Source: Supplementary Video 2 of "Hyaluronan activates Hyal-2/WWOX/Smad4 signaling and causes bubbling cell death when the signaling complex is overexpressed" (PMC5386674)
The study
The authors treat cultured cells with hyaluronan (HA), a large extracellular sugar polymer, and test how the proteins Hyal-2, WWOX, Smad4 and p53 interact and what the cells do.

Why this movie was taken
It overlays FRET signal on bright field for living human DU145 prostate cancer cells transiently transfected with ECFP-Smad4, EGFP-WWOX and DsRed-monomer-p53, cultured overnight, then given HA (25 μg/ml). Grey is bright field; the colour overlay (red here, presumably) is FRETc, calculated energy transfer from ECFP through EGFP to DsRed, reporting closeness of the three proteins. The legend warns that floating dead cells can give false signal. Single panel, wide-field inverted microscope, scale bar 50 µm. The legend says one picture per 20 min; the hard-to-read printed clock seems to run to about 1110 min, nearer 15 min per frame.

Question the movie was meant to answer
Does FRET signal change over time after HA, where in the cells, and what happens to cell shape and survival?

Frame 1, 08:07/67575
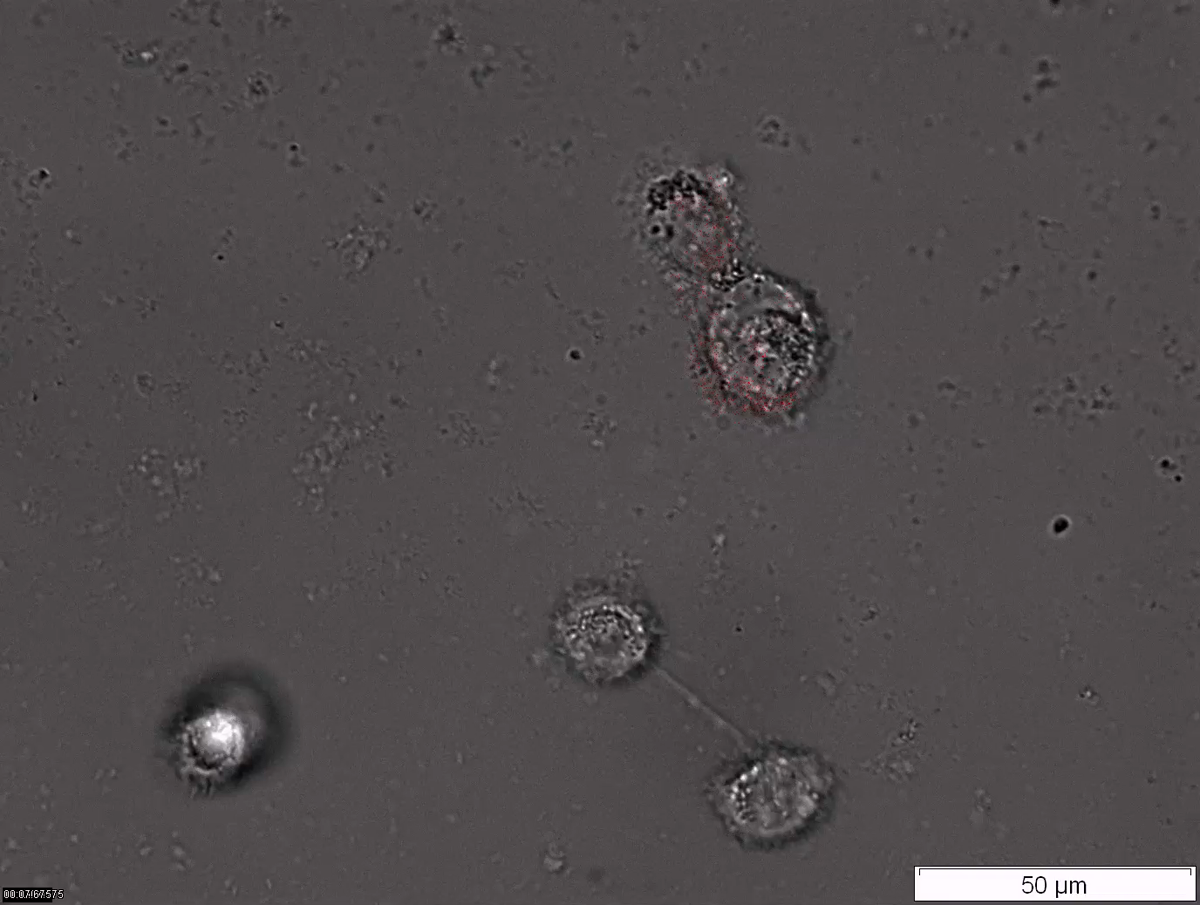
These DU145 prostate cancer cells are being tested for whether hyaluronan brings three tagged regulators together: Smad4, which carries TGF-β-family signals to genes; WWOX, a WW-domain adaptor and tumour suppressor; and p53, which can trigger arrest or death. DU145's own p53 is mutant [PMC3866570], so the transfected copy matters. In other work, hyaluronan engages surface Hyal-2, which can recruit WWOX and Smad4 and move with them to the nucleus [PMC5138198]. FRETc should rise only where the tags lie within roughly 10 nm, so it reports proximity rather than protein amount or proven binding.

At the start, the signal is weak and patchy, confined to two touching cells: along one side of the smaller cell, and mostly at the outer margin of the larger, with a few spots further in. There is no clear nuclear concentration. The other cells show none, perhaps because transient transfection missed them or their complexes are too few. Two of these are joined by a thin, straight strand just over 20 µm long, probably a late cytokinetic bridge, though a membrane nanotube or retraction fibre is possible. What looks like a lone cell is probably two bodies stacked: a granular, attached one with short spikes at its edge, and a refractile one raised above it, whose blurred outline projects to one side. All the cells are compact rather than well spread, so rounding alone cannot later be credited to hyaluronan.

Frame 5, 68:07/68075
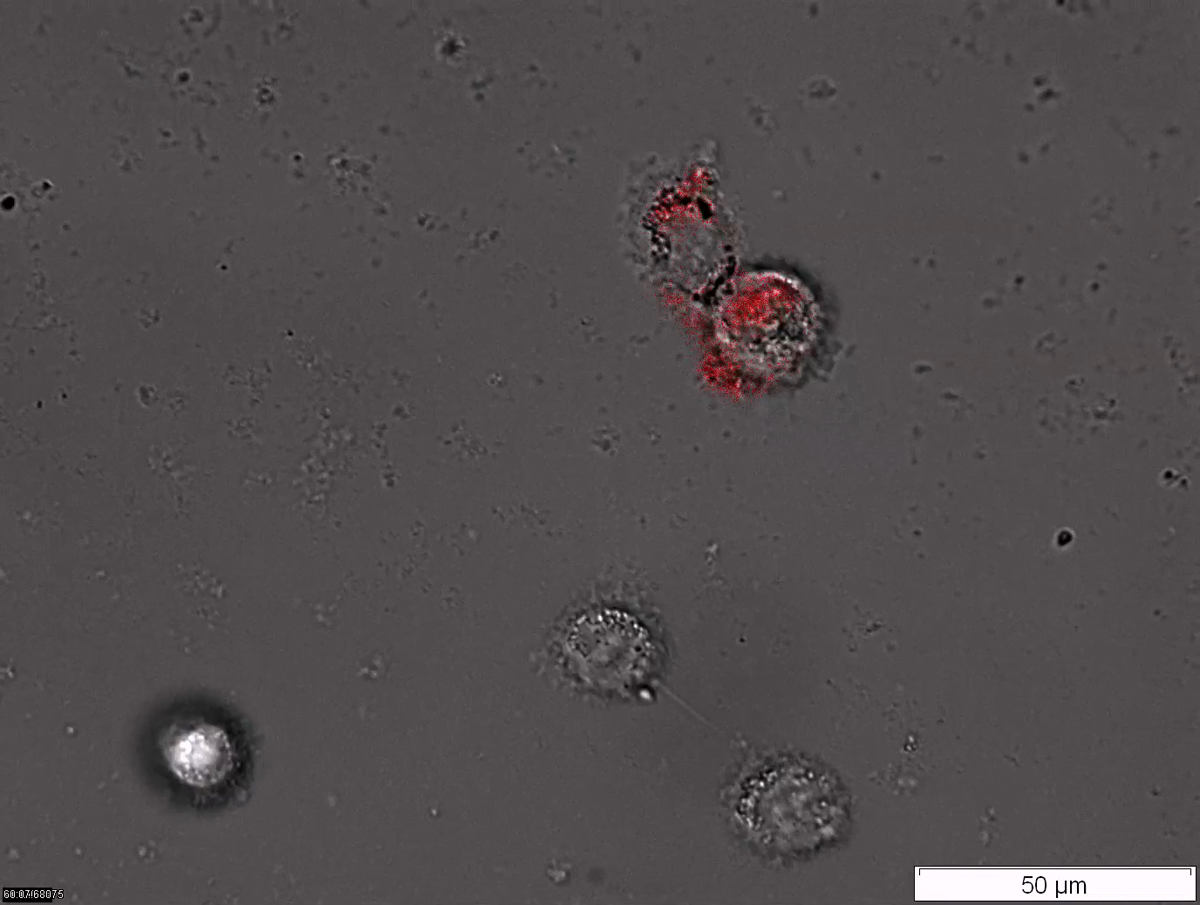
The three tagged proteins come close together in the two touching cells, but not steadily. The weak starting FRETc fades until neither cell shows any at 30 min, returns in the larger cell's interior at 45 min, and by now is far stronger in both. In the larger cell it fills part of the cell body and the margin below the smaller cell; in the smaller, it gathers among dark granules at the end away from the contact. The FRETc-only record of the same cells (Video 1) keeps a faint level through the early fade and brightens in both cells at 45 min, which supports a real rise. Nuclear entry cannot be judged without a nuclear marker. Hyaluronan may be driving complex assembly, though focus shifts, granule-associated background or rising expression could contribute.

Both cells remain attached, without obvious death. The linked pair stay signal-free; their strand thins and gains a persistent bead beside one cell, possibly a midbody, which modestly favours a late cytokinetic bridge.

The lone-looking cell opens by 45 min into a blurred, raised body beside a granular, attached one, then the raised body swings back on top. This is a stacked pair rather than one cell blebbing or preparing to divide here; whether they are daughters of an earlier division is unknown.

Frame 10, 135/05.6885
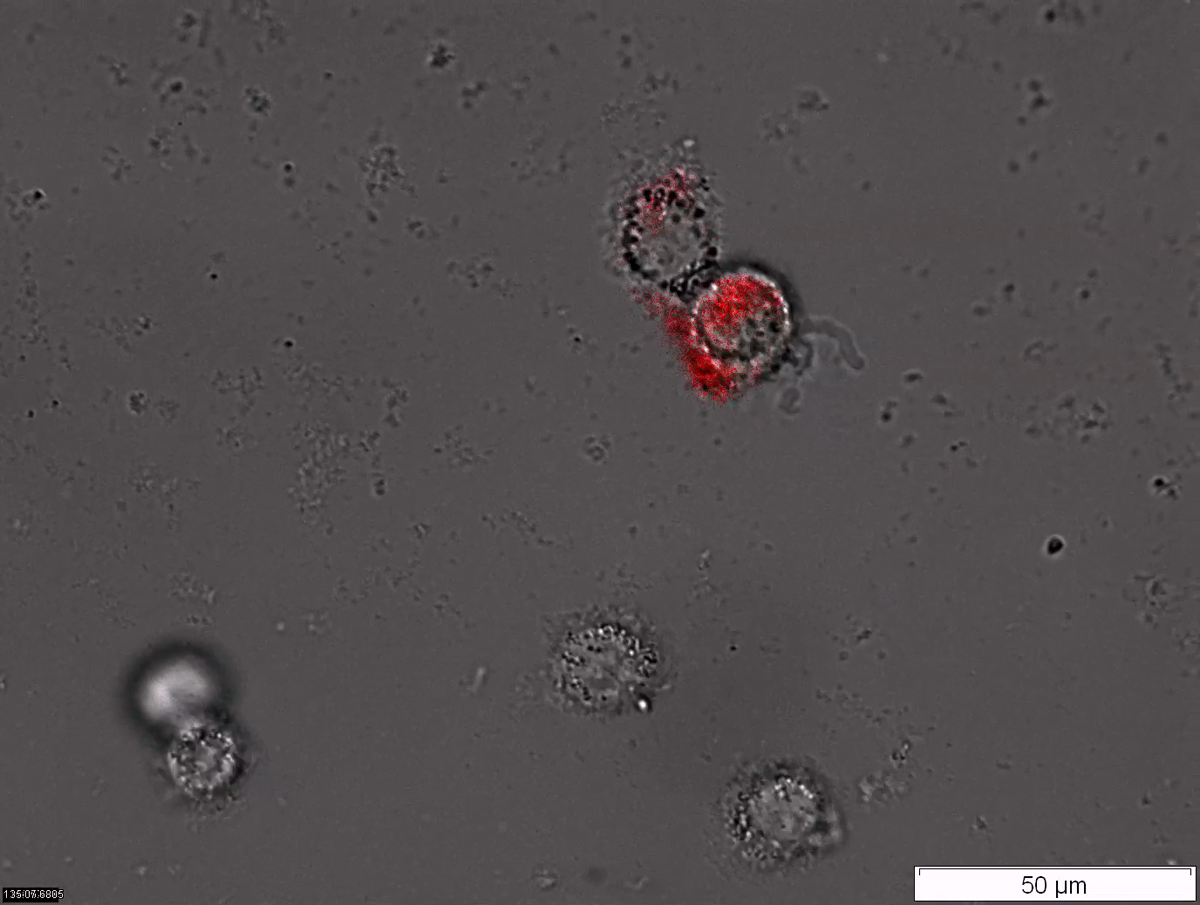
The larger of the two touching cells keeps Smad4, WWOX and p53 in close proximity, with strong FRETc in its body and the flattened margin beside its neighbour. The smaller cell keeps a weaker, granule-associated signal. Both dip sharply at 105 min and recover within a frame. The FRETc-only record of the same experiment dips only slightly then, and shows no lasting fall in the smaller cell, so most of this dip and the apparent weakening is probably display or focus rather than complex loss. A floating particle also gives FRETc at that moment, showing that some signal can be false. The larger cell pushes out and reshapes a thin, folded membrane process on its free side, showing active cortex rather than obvious death.

The linked pair lose their visible strand early, while the bead stays with one cell. This fits abscission with a retained midbody remnant, though simple breakage is possible.

The stacked pair swings open further, leaving one body attached and granular and the other raised beside and above it, joined by a narrow waist. They may be recent daughters or simply two adherent cells; no division is seen. Neither shows FRETc, so their movements give no link to complex formation.

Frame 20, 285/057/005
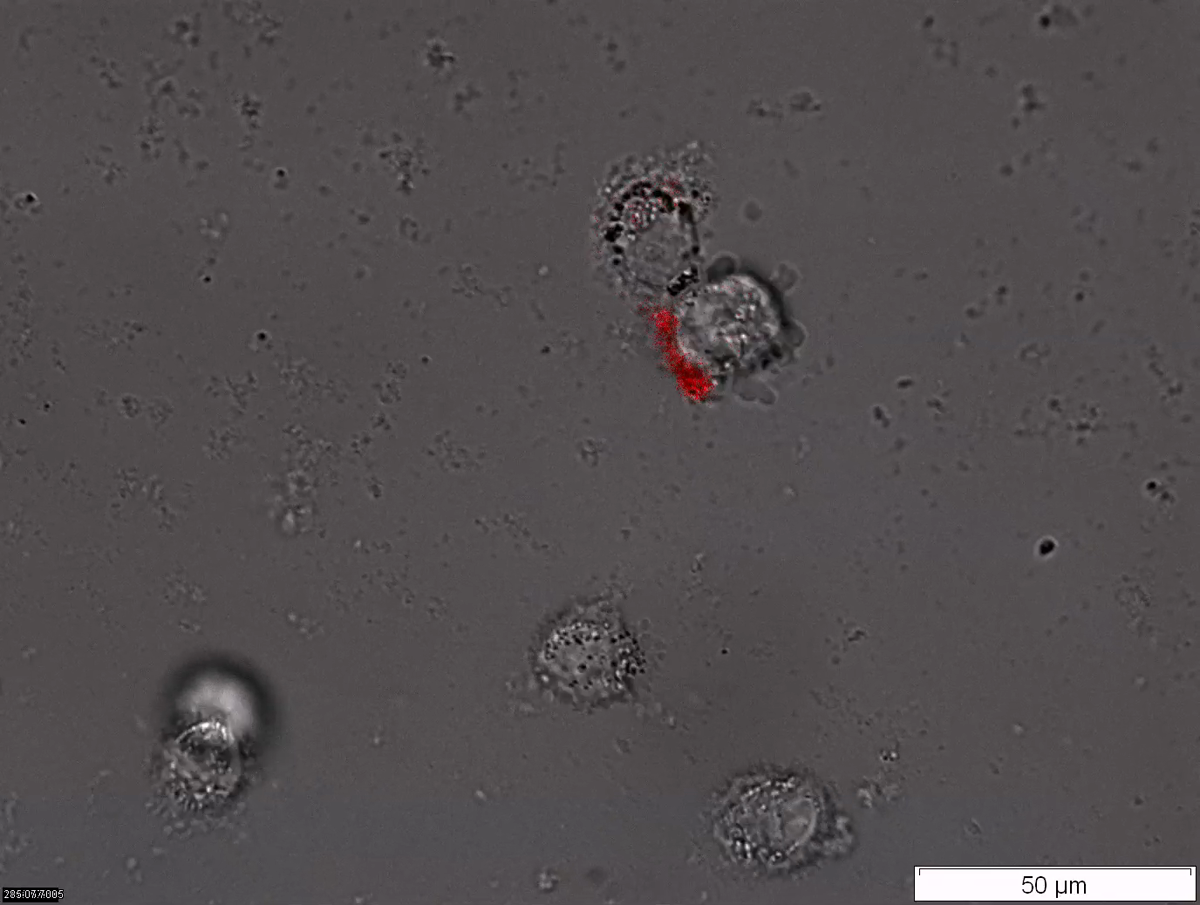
The larger touching cell no longer keeps Smad4, WWOX and p53 detectably close throughout its body. FRETc there drops sharply at first, lingers weakly, then vanishes, while the flattened margin beside its neighbour stays strong. Complexes may be dissociating or being degraded in the body, or shape and focus may hide them; transport to the margin is unproven. That margin could also be a separate fragment or part of another cell. The smaller cell keeps only faint, fluctuating signal.

The larger cell's thin process shortens and gives way to rounded blebs as its body becomes irregular and granular. Cortical contraction is probably detaching membrane locally; this could be early death, but the cell stays attached and blebbing can be reversible.

In the formerly linked pair, one cell loses its bead from view late and spreads slightly, perhaps after releasing or engulfing a midbody remnant. The raised body shifts over its attached partner, whose footprint widens; they remain together, without resolving whether they are daughters.

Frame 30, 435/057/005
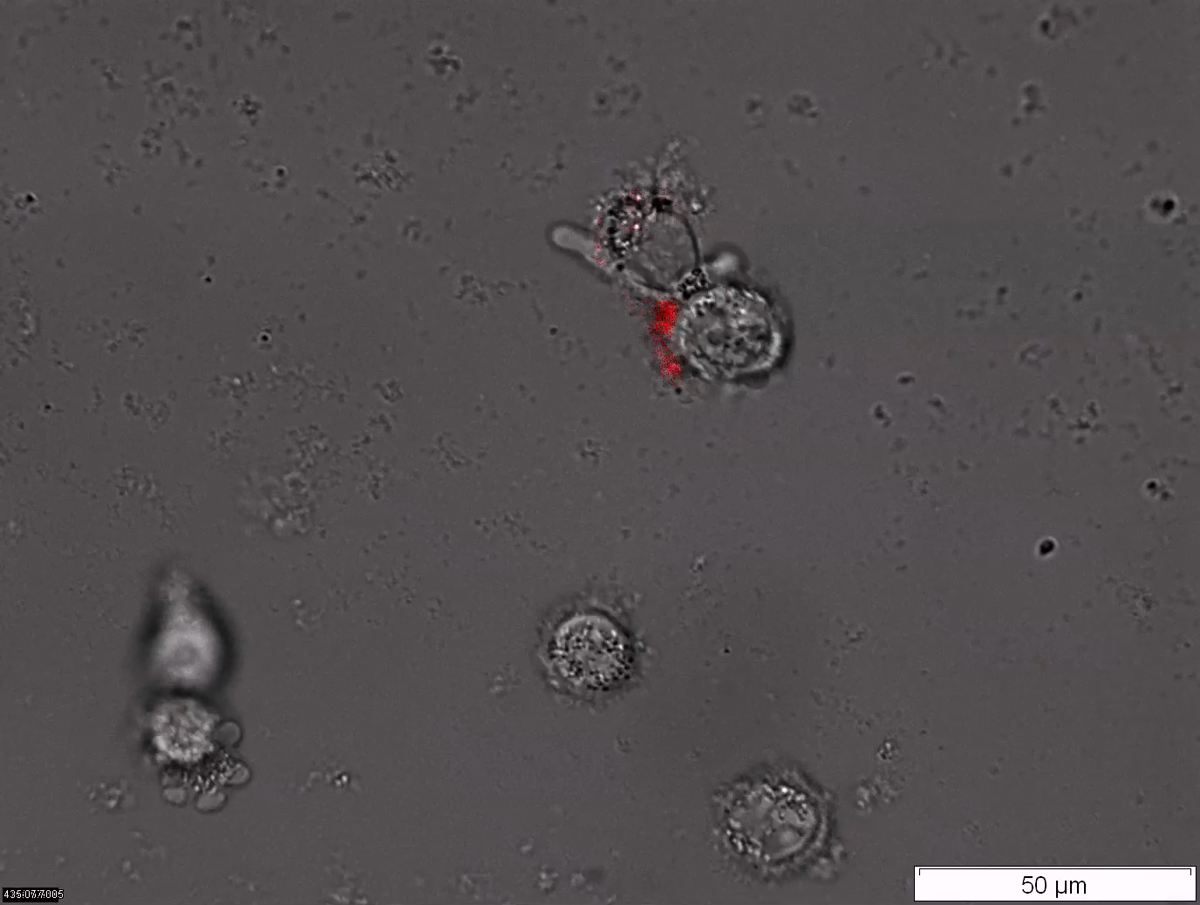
The larger touching cell brings Smad4, WWOX and p53 close again in its body, but only transiently: FRETc is absent there at first, strengthens by 345 min, is strong again at 405 min as the cell deforms and extends a thin process about 11 µm long, and is gone from the body now as the cell becomes rounder and smoother. Body loss is therefore not a lasting decline. Between these peaks, all signal in both cells, including the long-lived margin, vanishes twice for a single frame. The first blank, at 375 min, is almost certainly a display dropout, because the FRETc-only record of the same cells keeps a strong margin and a strong smaller cell then. The second, at 420 min, is blank in both records; loss in every place at once still suggests a measurement failure, though a shared cellular change cannot be excluded. The margin signal then returns, over a smaller area.

Outside these blanks, the smaller cell keeps granule-associated FRETc while its granules crowd to one side. A clear, finger-like protrusion about 11 µm long ends the interval beside it, probably a pressure-driven bleb.

In the stacked pair, the raised body slides off and tapers, while its attached partner contracts beside a granular, blebbing cluster. This suggests cortical failure and possibly early apoptosis, although neither shows FRETc, so blebbing here does not require detectable complexes. One formerly linked cell also rounds up; all remain in place.

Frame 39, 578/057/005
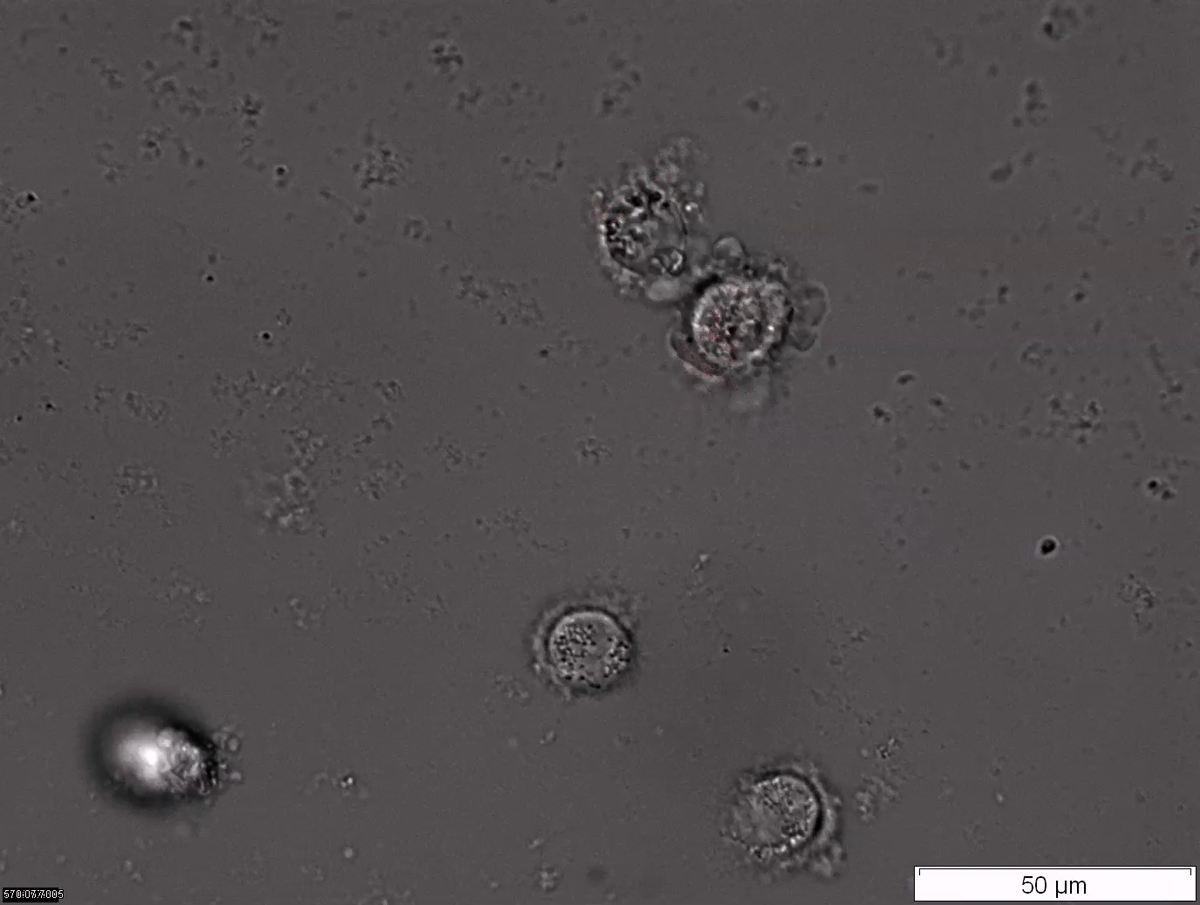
The touching cells again show linked swings in Smad4-WWOX-p53 proximity: FRETc strengthens in both, falls low at 480 and 510 min, returns strongly from 525 min, including through the larger cell's body, and is almost gone now, even at the margin. The lows at 480 and 510 also appear in the FRETc-only record of the same experiment, so they are not just an overlay fault, although focus or a shared cellular response could both explain them. The present blank does not appear there: that record shows both cells strongly lit, so the proteins are still close and the merged picture has dropped the signal.

The cortex gives way repeatedly. Several clear fingers, from about 11 to 28 µm long, come and go near the contact and on the larger cell's free side, each changed or gone within about a frame. The longest, at 555 min, clearly leaves the larger cell. Their smooth, granule-free look suggests pressure-driven blebs that retract or burst. The larger cell ends ringed by blebs. The smaller keeps its outline while material crowds its clear dome, which gives no evidence of shrinkage or death.

The raised stacked cell swings around its blebbing partner without detaching, as if tethered. The formerly linked cells stay round, attached and signal-free.

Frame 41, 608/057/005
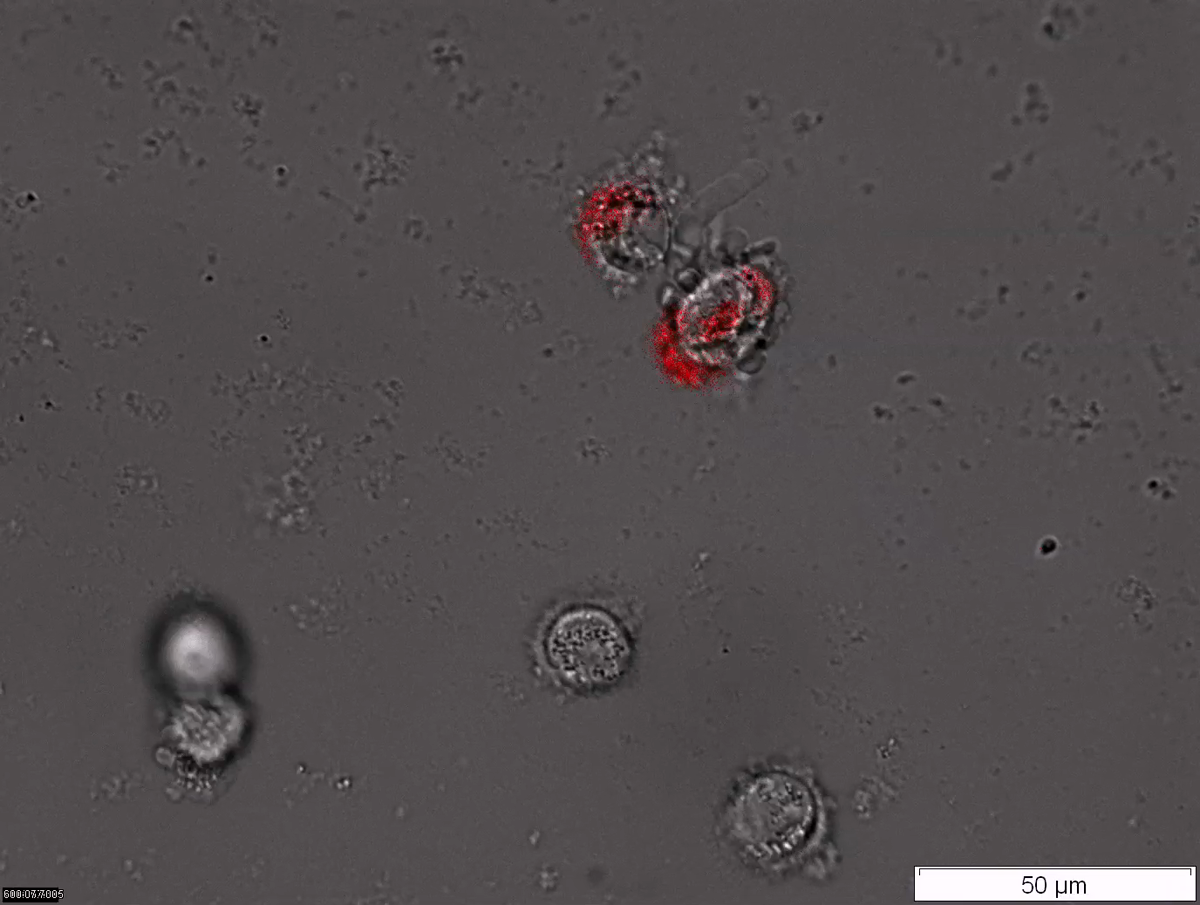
The touching cells regain visible Smad4-WWOX-p53 proximity in places that held it before. In the overlay, FRETc returns first through the larger cell's body, then builds in the smaller cell's granule-rich side and the larger cell's outer margin. The FRETc-only record of the same cells shows the smaller cell strongly lit in both frames, so this staggered order is probably a matter of display rather than one cell assembling complexes before the other. The formerly linked cells stay signal-free.

The larger cell loses most of its blebs, then forms new ones. Another clear finger, nearly 20 µm long, appears near the contact, probably pressure-driven; its parent cell is uncertain. The smaller cell regains a smooth, clear dome with its granules pushed to the opposite side. Such reversals suggest repeated cortical rupture and repair.

The stacked pair turns roughly a quarter circle as a unit, with the raised body kept roughly opposite the bleb cluster. This suggests firm cell-cell attachment; because the cluster itself moves little, it may be the pivot.

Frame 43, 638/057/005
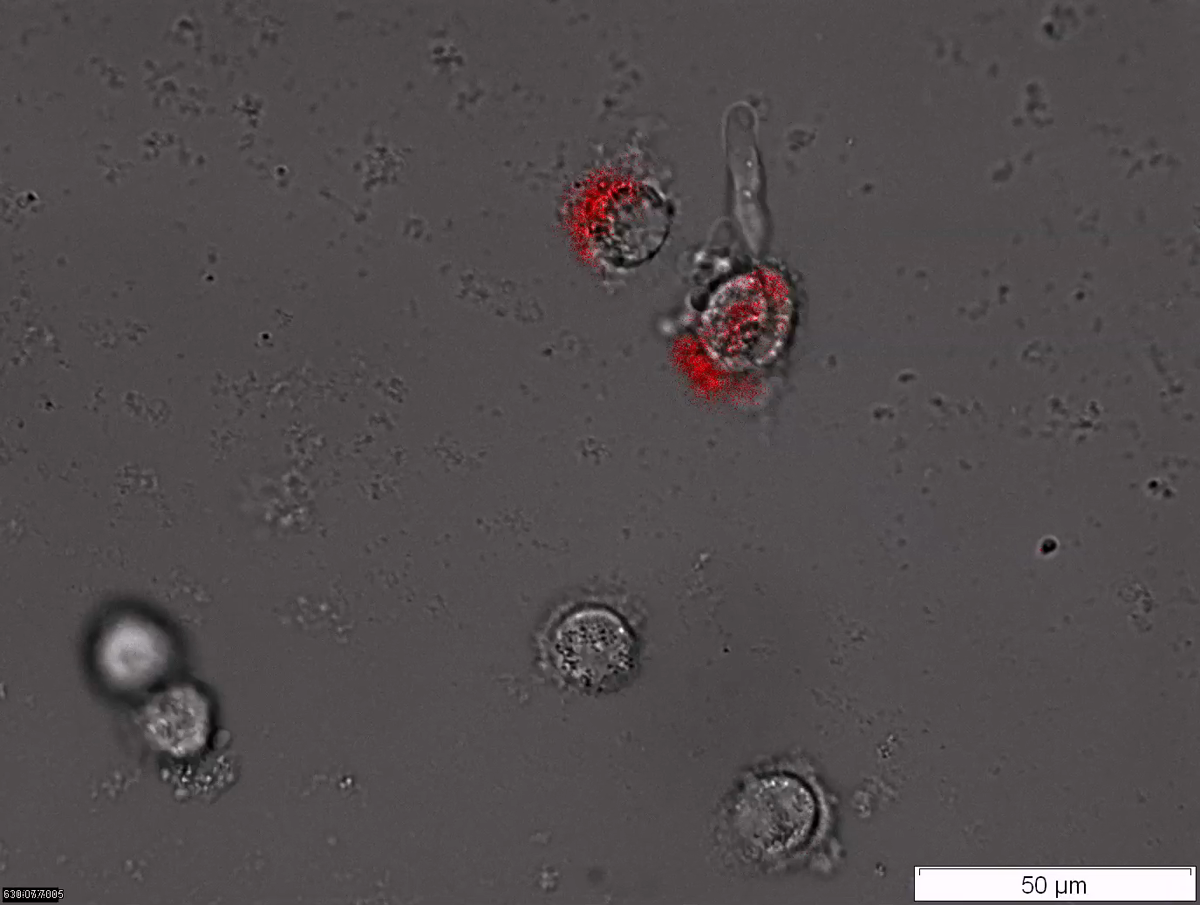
The larger touching cell pushes out a new finger about 26 µm long after the earlier finger disappears. Its base clearly joins the larger cell. It has small spots and a narrowed waist, so cytoplasm has probably flowed in through a weak site in the cortex. It carries no FRETc. Most blebs on the free side are gone, while a cluster remains facing its neighbour. The two cells draw apart, opening a gap and losing visible contact.

FRETc nevertheless persists in both: as a crescent beside the smaller cell's clear dome, and in the larger cell's body and outer margin. Close proximity of the three proteins therefore does not need this contact.

The stacked pair tilts and swings while its bleb cluster stays nearly fixed, which suggests that the cluster is an anchored pivot. The formerly linked cells remain round and signal-free.

